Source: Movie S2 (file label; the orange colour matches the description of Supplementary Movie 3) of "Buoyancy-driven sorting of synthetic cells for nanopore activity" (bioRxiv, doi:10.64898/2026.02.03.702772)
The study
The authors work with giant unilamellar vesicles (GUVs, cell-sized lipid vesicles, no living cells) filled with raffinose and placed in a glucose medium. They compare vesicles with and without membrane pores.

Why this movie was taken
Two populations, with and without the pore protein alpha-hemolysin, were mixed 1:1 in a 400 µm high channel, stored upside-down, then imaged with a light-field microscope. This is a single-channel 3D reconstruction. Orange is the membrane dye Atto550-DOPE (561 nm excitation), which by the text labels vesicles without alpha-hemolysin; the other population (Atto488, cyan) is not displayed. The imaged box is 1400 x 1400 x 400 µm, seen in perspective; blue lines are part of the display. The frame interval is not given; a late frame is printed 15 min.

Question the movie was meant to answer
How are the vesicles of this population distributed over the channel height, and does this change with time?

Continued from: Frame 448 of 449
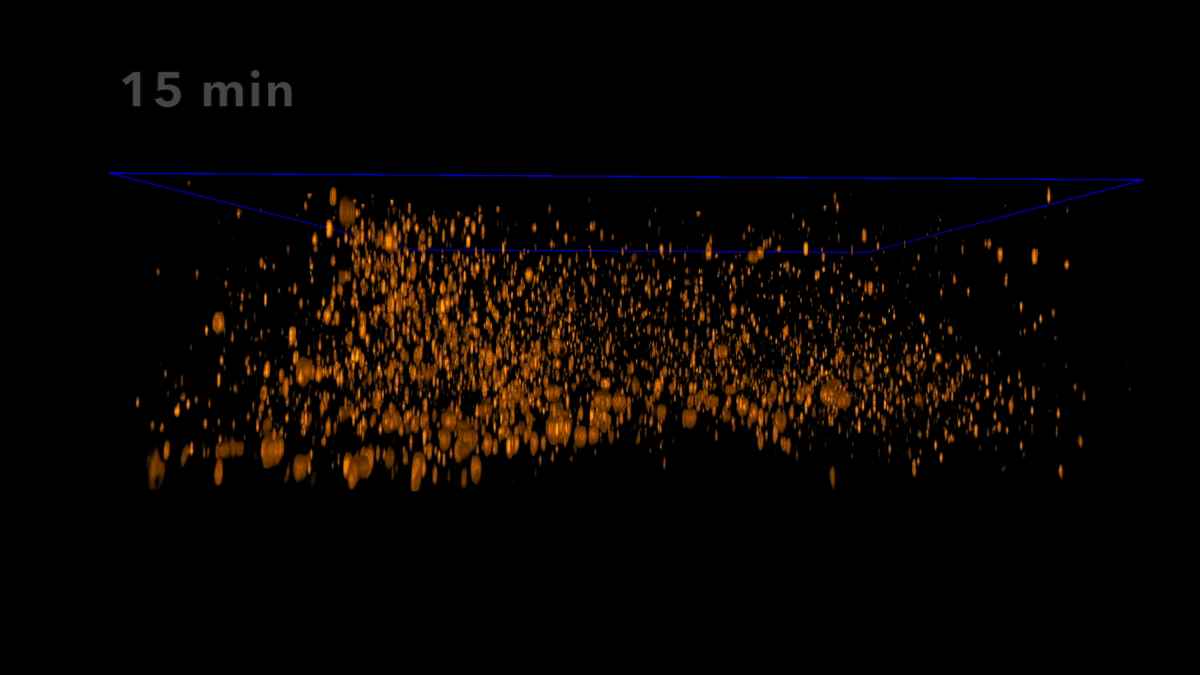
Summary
These giant vesicles are cell-sized bilayer compartments. By the text they lack alpha-hemolysin, so the membrane should hold raffinose inside while glucose surrounds it, leaving the lumen denser than the medium. Consistent with this, they settle. At the start a dense crowd on one side fills the channel height, while elsewhere most small vesicles already lie in a low band. Over the first 5 min large vesicles fall through mid-channel, slow near the floor and join a growing bottom layer. From 5 to 15 min more vesicles enter beneath the upper face on the crowded side and descend, and the last large ones followed to the floor land at about 12 and 15 min. Later large vesicles sink at roughly a quarter or less of the first wave's apparent pace, yet one keeps nearly the same pace for more than 7 min, which argues against steady loss of its density excess. From about 13 min the whole crowd drifts inward, so flow adds to sedimentation.

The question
The movie answers it largely for this population. Label in the near floor region about doubles by 5 min (frame 129) and about triples by 12 to 15 min (frames 341 and 448). Away from the crowd the distribution is bottom-heavy from frame 1 and changes little: about 70% of the label lies low. On the crowded side, vesicles fill the height and the upper part thins only late, so settling there is incomplete. The displayed label grows about 1.7-fold, so vesicles enter the box and a closed height profile cannot be made. Overlap and perspective also limit counts. The companion channel of the same recording, which shows the pore-bearing vesicles, serves as a control: they stay spread over the height, with under half of the label that low, and in the crowd sink about a quarter as fast while drifting sideways equally. This supports density, not flow, as the cause of most of the sinking.

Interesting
First, late large vesicles sink far more slowly than early ones of similar apparent size, and small ones sometimes outpace them. Encapsulation may vary, or some bodies may be loose groups. The slowing is secure, its cause uncertain. Tracking calibrated radius and speed in dilute samples, with a lumen dye, would help.

Second, the most persistent hovering vesicle near one side edge rises for about 9 min, and it carries both membrane dyes. It may therefore belong to the pore-bearing population or have taken up its lipid, and have exchanged its sugar. A neighbour of that population rises with it, so local upward flow probably contributes. Imaging a lumen influx dye on doubly labelled vesicles would separate the two.

Third, large floor vesicles touch without visible fusion or bursting, and one creeps inward over the movie while the largest near-side one hardly moves. They may differ in adhesion, with flow pushing the looser one; I hold this tentatively, as the shift is small. Passivated versus adhesive floors and contact-angle imaging would test it.

